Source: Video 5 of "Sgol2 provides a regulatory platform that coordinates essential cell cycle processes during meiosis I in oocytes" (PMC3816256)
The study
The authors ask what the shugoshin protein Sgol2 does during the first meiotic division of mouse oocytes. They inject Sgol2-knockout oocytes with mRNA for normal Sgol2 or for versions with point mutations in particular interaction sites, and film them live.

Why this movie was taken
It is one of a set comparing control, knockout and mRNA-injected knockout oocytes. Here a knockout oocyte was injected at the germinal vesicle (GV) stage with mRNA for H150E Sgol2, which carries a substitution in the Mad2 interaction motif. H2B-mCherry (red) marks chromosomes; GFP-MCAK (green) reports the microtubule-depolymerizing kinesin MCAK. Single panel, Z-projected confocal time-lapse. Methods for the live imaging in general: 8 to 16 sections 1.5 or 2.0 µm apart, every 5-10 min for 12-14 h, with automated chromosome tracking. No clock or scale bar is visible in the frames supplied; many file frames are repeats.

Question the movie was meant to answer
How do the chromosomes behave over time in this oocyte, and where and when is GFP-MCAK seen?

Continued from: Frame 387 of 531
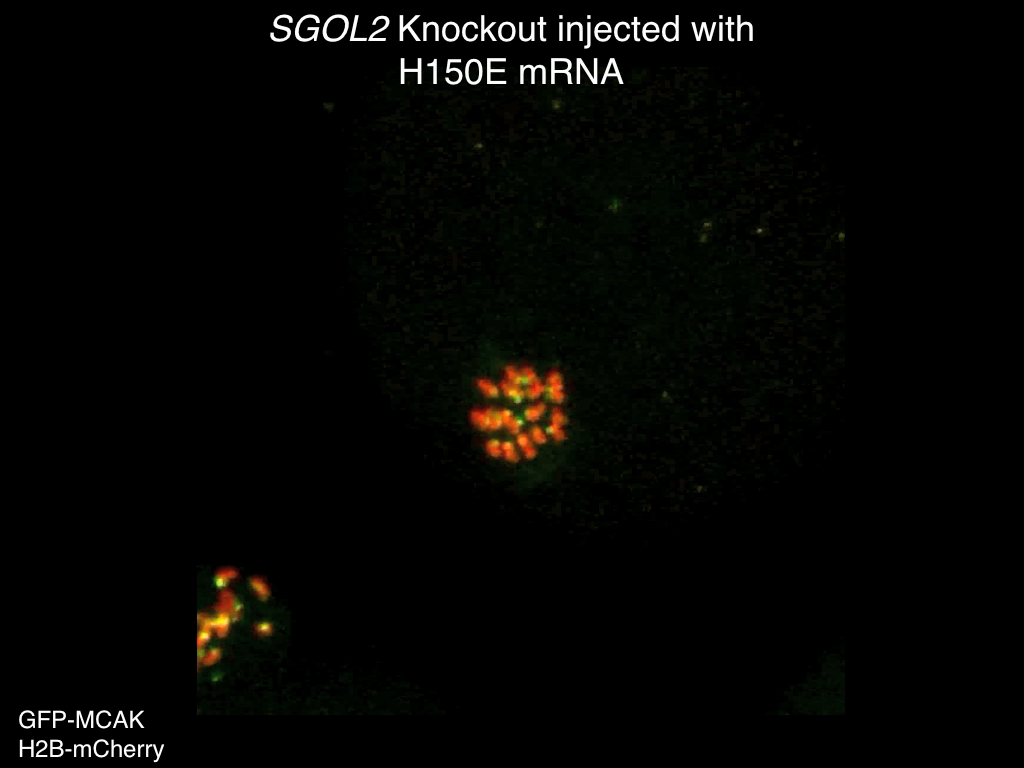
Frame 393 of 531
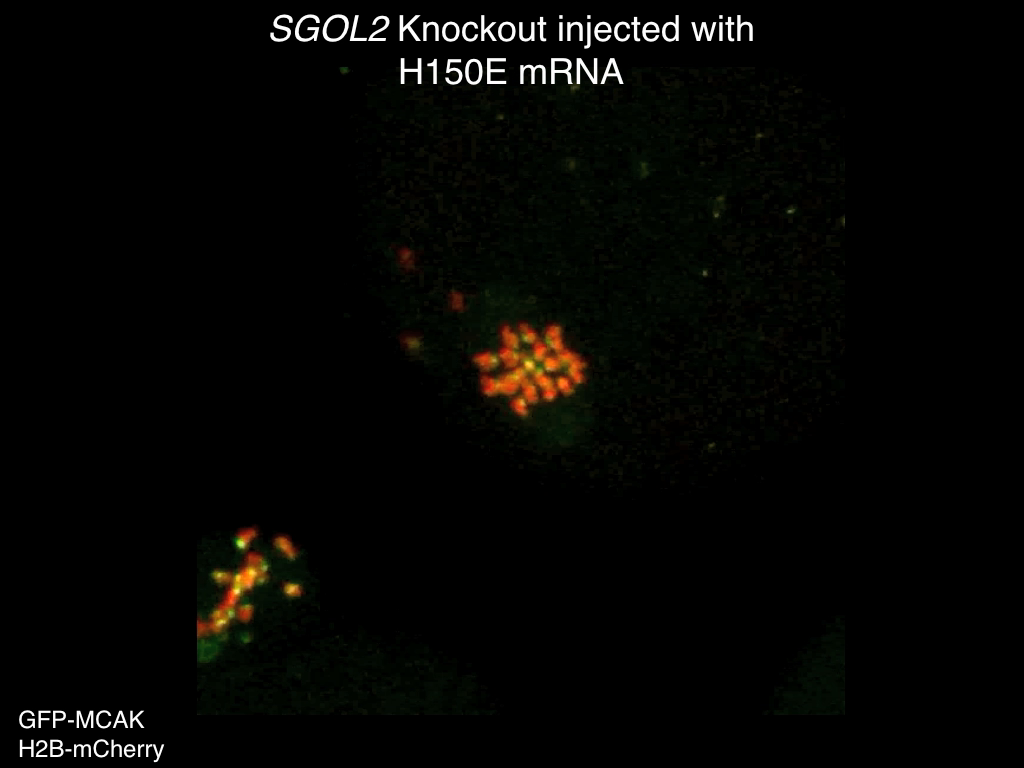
The oocyte remains in meiosis II with its chromosomes unseparated. In a single step, its rows closed into a tighter rosette, with GFP-MCAK foci toward the middle and many chromosome ends pointing outward. The GFP-MCAK haze still lies on opposite sides of the array, so the second spindle is probably bipolar and tilted toward the viewer. Chromosome movement within a metaphase II plate or a change of viewing angle could produce the new pattern; neither requires sisters to have parted, and the count still looks near twenty.

Three dim bodies appeared near the oocyte's edge, one with detectable GFP-MCAK. They are probably polar body chromosomes re-entering the imaged depth as the stack recentred, which favours that explanation for their earlier fading over complete degeneration. Their sudden appearance, with no matching loss from the rosette, argues against scattering from the oocyte's own set, though it cannot exclude it.

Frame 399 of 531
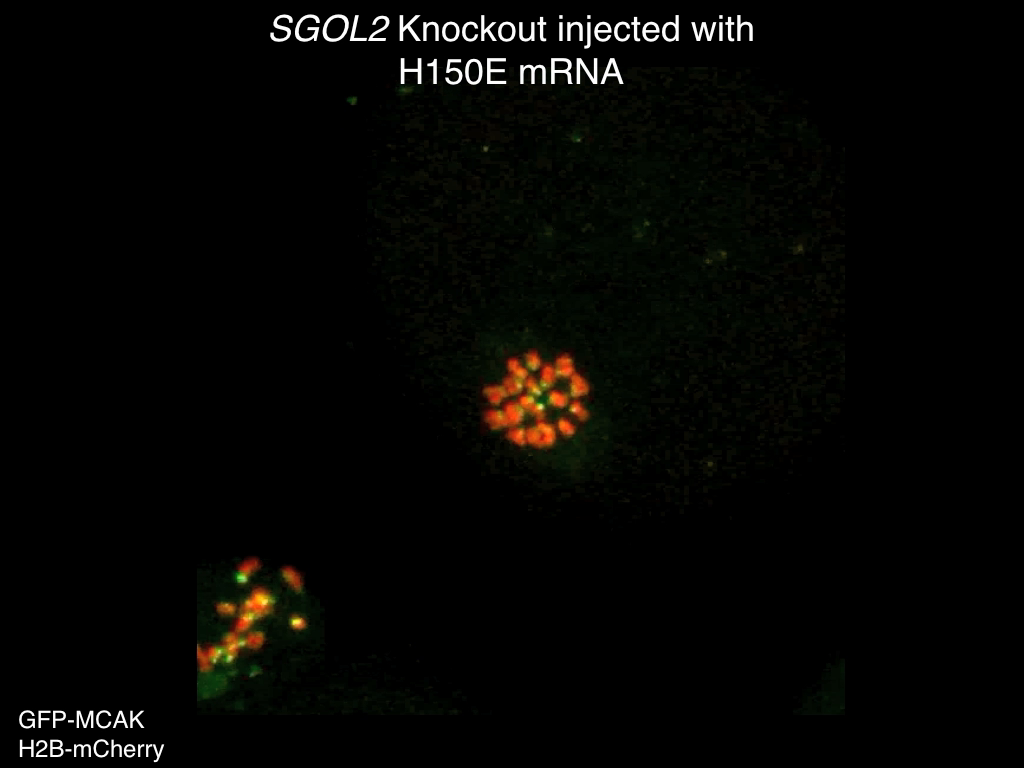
The oocyte is still in meiosis II, with its chromosomes held together as one set and no sign of anaphase. In a single step the rosette became rounder and its centre opened, with GFP-MCAK foci bordering the gap and most chromosome bodies lying outside them. This arrangement fits a metaphase II plate seen nearly end-on, with centromeres on the spindle and arms pushed outward. A prometaphase belt could still look similar. The bodies remain near twenty, so nothing suggests that sister chromatids have parted, although overlap still limits the count.

GFP-MCAK looks weaker on several outer chromosomes and in the spindle haze, but one step cannot distinguish release from a change in imaged depth.

The three dim bodies vanished with no obvious gain in the rosette, while oocyte and neighbouring chromosomes shifted together as the stack recentred. That favours polar body chromosomes slipping out of depth again over chromosomes rejoining the oocyte's set.

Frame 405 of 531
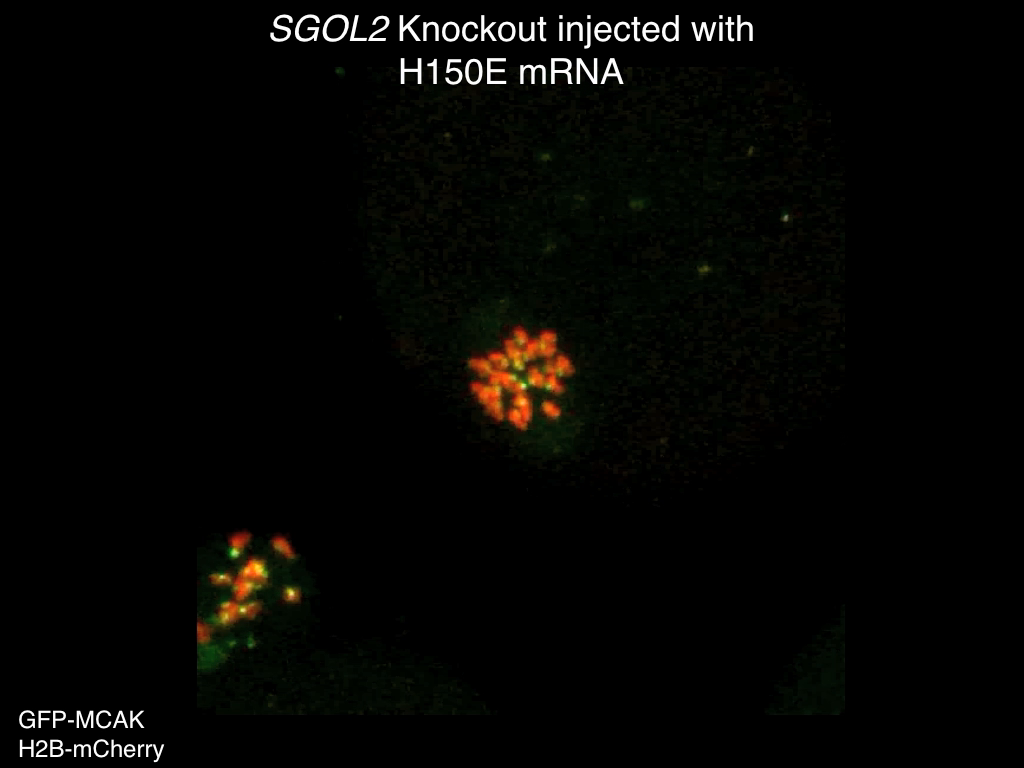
The oocyte is still holding its meiosis II chromosomes as one set, with no anaphase. The rosette became less regular in a single step: its open centre partly filled, neighbouring chromosomes packed into short radial groups, and one body at the rim now stands slightly apart. Chromosomes jostling on a spindle that is also tilting probably explain this. The separated body stays close to the others and has no obvious partner moving the opposite way, so it gives no sign of sister separation, though overlap still prevents a firm count.

GFP-MCAK foci remain concentrated toward the middle, with some on outer chromosomes. The spindle haze on opposite sides of the array is at least as clear as before, so the weakening noted last time was probably a change in imaged depth rather than MCAK release. The continued arrest fits the wait for fertilization known from normal metaphase II eggs, where APC/C is inhibited by Emi2, but neither is reported here.

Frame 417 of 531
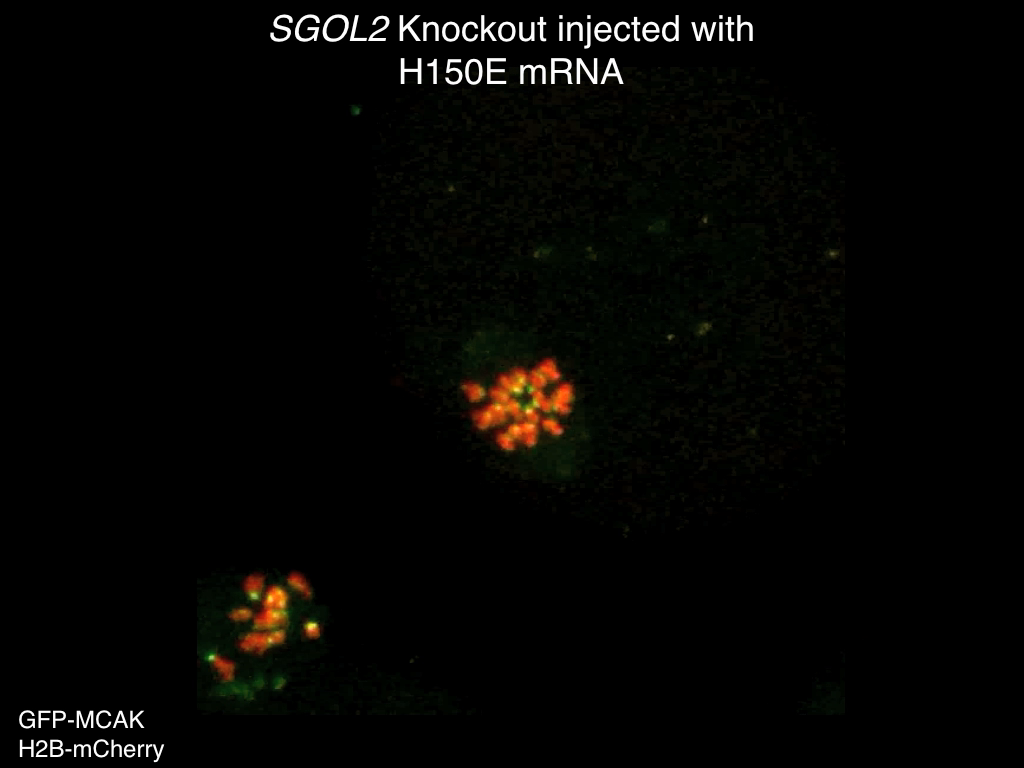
The oocyte continues to hold its meiosis II chromosomes on the spindle, with small adjustments but no anaphase. The body that stood apart at the rim rejoined its neighbours as the set tightened; a body on the opposite side then moved outward, while the others reopened a small central gap ringed by GFP-MCAK foci. Such brief, unpaired excursions fit whole dyads shifting as microtubule forces rebalance, better than sister separation, which should send partners apart. The return of the first body supports the earlier reading, although a tilting spindle could contribute and overlap still hides individual chromatids.

GFP-MCAK also remains as a clear haze on two opposite sides of the array, consistent with persistent spindle halves and continued centromeric MCAK. The set therefore remains coherent despite the altered Mad2 motif, though this alone does not show what H150E Sgol2 contributes. The neighbouring cell's chromosomes mostly kept their arrangement while shifting with the recentred stack, so the body newly exposed there is not evidence of movement.

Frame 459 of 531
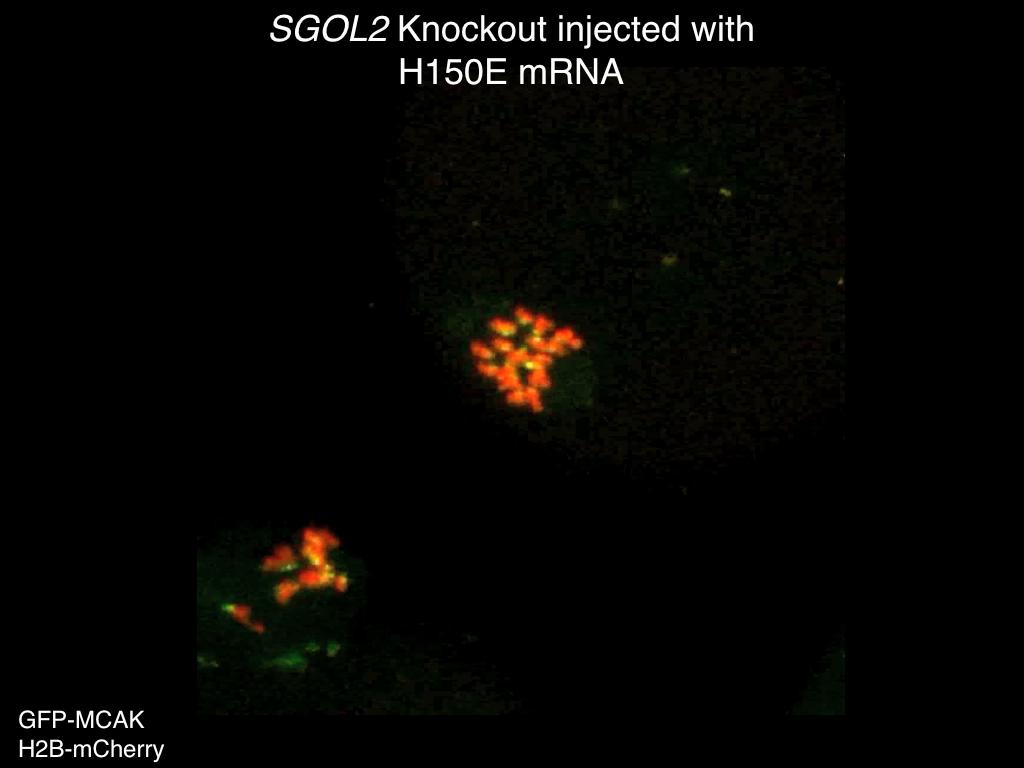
The oocyte remains in meiosis II with its roughly twenty chromosome bodies in one coherent set and no anaphase. The body that had moved outward stayed apart briefly, then rejoined its neighbours without a partner leaving in the opposite direction, as the earlier one did. This again fits an intact dyad being repositioned by microtubules better than sister separation. The central gap first widened, then filled, and the set is now more irregular, with small gaps. Chromosomes are probably shuffling within a plate seen obliquely, although changing spindle tilt could contribute.

GFP-MCAK foci persist, mostly toward the inside of the set, and its haze still occupies opposite sides, fitting continued centromeric MCAK and a bipolar spindle.

In the neighbouring oocyte's presumed polar body, an isolated chromosome with a bright MCAK focus gradually approached the main cluster while another stayed apart. A chromatin-free GFP-MCAK patch lies on the side facing that oocyte's cytoplasm, as a midbody remnant would. The changing arrangement shows real movement there, beyond shifts of the imaged field, but says nothing about segregation in the tracked oocyte.

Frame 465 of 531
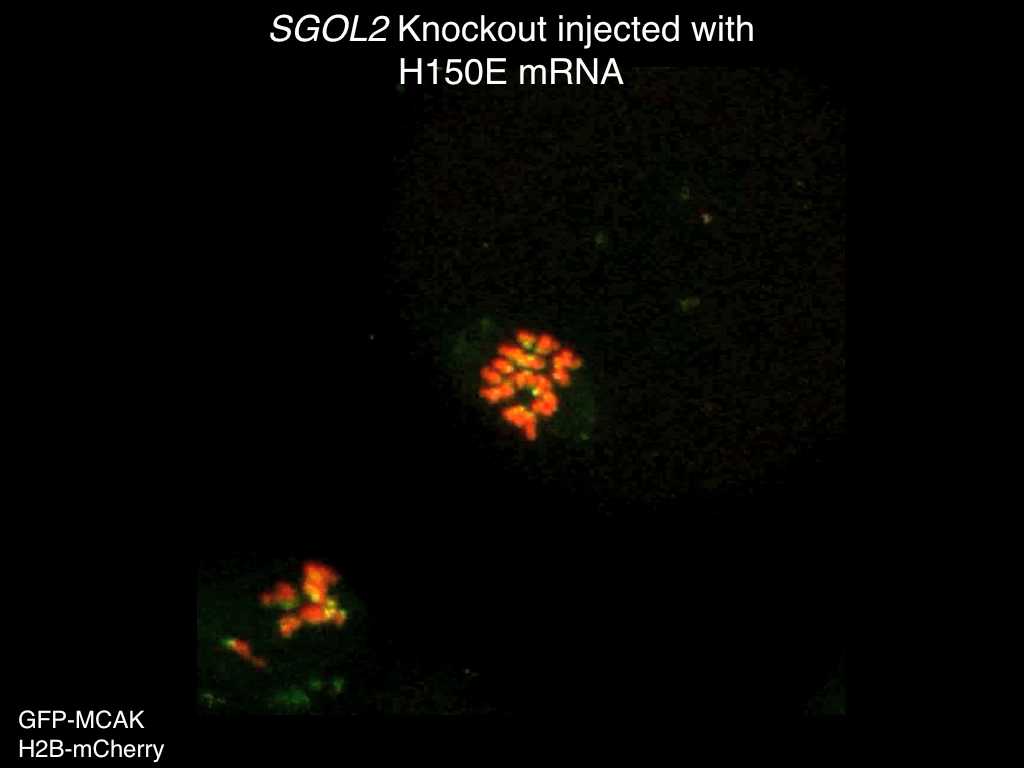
The oocyte still holds its meiosis II chromosomes in one coherent set, with only a single-step reshuffle and no anaphase. The bodies have drawn into a rounder array, and a small gap has reopened off-centre with a bright GFP-MCAK focus at its edge. A short group at one rim now stands slightly apart, with no matching departure on the opposite side. Dyads probably continue to jostle on a dynamic, tilted spindle, whose two halves still show as faint GFP-MCAK haze on opposite sides.

The neighbouring cell's chromosomes kept almost the same arrangement while both sets shifted together, so that displacement is stack recentring. Against this nearly static neighbour, the rearrangement in the tracked oocyte is more likely its own chromosome movement or spindle tilt than a change in imaging. Continued coherence fits preserved sister pairing but adds no direct test of it.

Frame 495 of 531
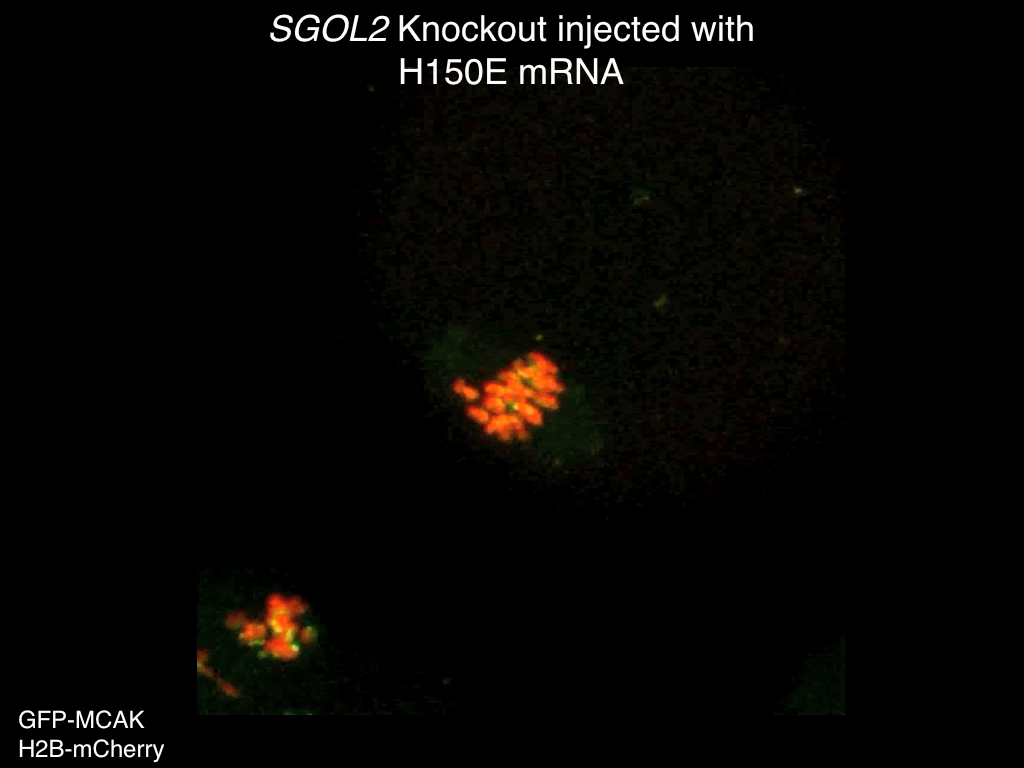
The oocyte keeps its meiosis II chromosomes on the spindle without anaphase, and the spindle has probably turned further toward side view. The short group at the rim rejoined first, giving a rounder rosette. Over the next steps, many bodies came to lie nearly parallel along the line joining the two GFP-MCAK hazes, and the set narrowed into a broad band across that line. This fits dyads under tension from opposite poles, and favours a tilted plate over a prometaphase belt as the explanation for the earlier rosettes, although true tightening could contribute.

In the last step, one body at the band's edge moved toward one haze with no partner visible on the opposite side. It could be a dyad making another excursion; an unpaired chromatid cannot be excluded, but the rest remain together.

GFP-MCAK foci persist within the band and the hazes are clearer, consistent with retained centromeric MCAK and a bipolar spindle.

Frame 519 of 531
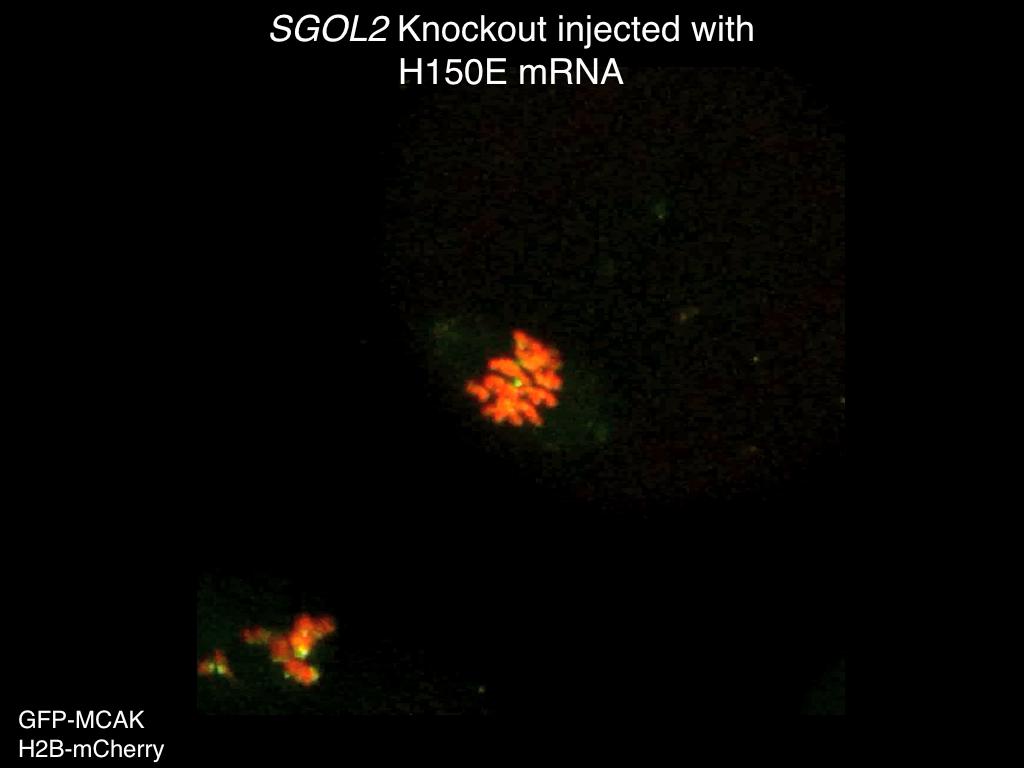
The oocyte still holds its meiosis II chromosomes together on the spindle without anaphase, while GFP-MCAK on those chromosomes continues to weaken. The body that had moved toward one pole rejoined the set by the next step, which favours another dyad excursion over the unpaired chromatid left open last time. The chromosomes then shuffled within the band, many keeping their parallel alignment, before a small central gap reopened around a bright GFP-MCAK focus and the band became less regular. Sister pairing remains inferred from this coherence.

That focus is now one of few that stand out: chromosomal MCAK has fallen by roughly a third to a half since the metaphase II row formed. The spindle hazes have kept their brightness, so bleaching or falling reporter supply is unlikely to be the whole cause. Centromeres may be losing MCAK, or the turning plate may hide foci among overlapping chromosomes. Brighter spots still mark the outer ends of the hazes, possibly MCAK at the spindle poles, although neither poles nor tubulin is marked.

In the neighbouring oocyte's presumed polar body, the small body beside the main cluster is no longer separate, and a long, thin chromosome with MCAK at one end abruptly gave way to a shorter shape with two foci. Recoil after loss of microtubule tension could explain this, as could turning or partial exit from the field.

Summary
The oocyte completed meiosis I and then held a meiosis II spindle. No clock is shown, so times are frame numbers; pictures changed about every six frames, probably 5–10 min each. An intact germinal vesicle (frame 1) gave way to condensed bivalents by frame 69, and GFP-MCAK accumulated on them as foci, probably centromeres. The bivalents rearranged, bi-oriented by about 201 and held a fluctuating metaphase I plate through 267, as microtubule pulling worked against chiasmata. By 279 homologues had separated, as expected when separase cleaves arm cohesin, and one set already lay in a protruding lobe. MCAK left the chromosomes and gathered between the two sets, faintly at 279 and clearly at 285–291, during apparent polar body extrusion. The retained chromosomes individualized without re-forming a nucleus, regained MCAK and congressed by 357. From 387 to 519 they shuffled as one set, with no anaphase, while their MCAK slowly weakened. This coherence favours sisters kept paired by centromeric cohesin, which is the job of Sgol2-recruited PP2A, but neither molecule is visible.

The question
The movie answers the descriptive question clearly for this oocyte. Bivalents condensed (69), aligned (201–267) and segregated without an obvious laggard (279); the retained set re-aligned (357) and stayed together (387–519). GFP-MCAK was barely detectable at 1, marked presumed centromeres from 69 to 267, was lost from chromosomes during anaphase, lay between the sets at 279–291, and was back by 357. Single companion videos help interpret this. The uninjected knockout has MCAK on the spindle but no comparable foci, so H150E Sgol2 probably recruits MCAK. The meiosis II rosette resembles that of a knockout given normal Sgol2, while one given N54A Sgol2 has scattered small bodies, so H150E probably also supports cohesion. Sister pairing is still inferred, Mad2 binding and checkpoint activity are not measured, and one oocyte per condition cannot show how complete the rescue is.

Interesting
1. GFP-MCAK moved from chromosomes to a bar, then a round patch, between the segregating sets (279–291). It may trim midzone microtubules or simply bind them. A similar patch forms in the control, the knockout and the Sgol2-rescued oocyte, so it probably does not need Sgol2. Co-imaging tubulin and PRC1, then depleting MCAK acutely at anaphase, would test its role.

2. Chromosomal GFP-MCAK is weaker in meiosis II than at metaphase I (267) and falls by a further third to half between 357 and 519, while the spindle haze stays steady. The foci stay bright in meiosis II in the oocyte given normal Sgol2. H150E may be less stable or hold MCAK less well after anaphase; mRNA dose, overlap and orientation are alternatives. My confidence is moderate that the loss is real, low on its cause. Quantify Sgol2 and MCAK against a constitutive centromere marker at both stages, with wild-type and H150E protein at matched levels.

3. Between 302 and 338 chromatin lay over the MCAK patch, and a string of bodies briefly linked it to the oocyte's set. Polar body chromosomes may only have overlapped the oocyte, or some may have rejoined it; confidence is low either way. Photoconverting H2B in one set at anaphase, with a membrane marker and full three-dimensional stacks, would show whether any chromosome crosses back.

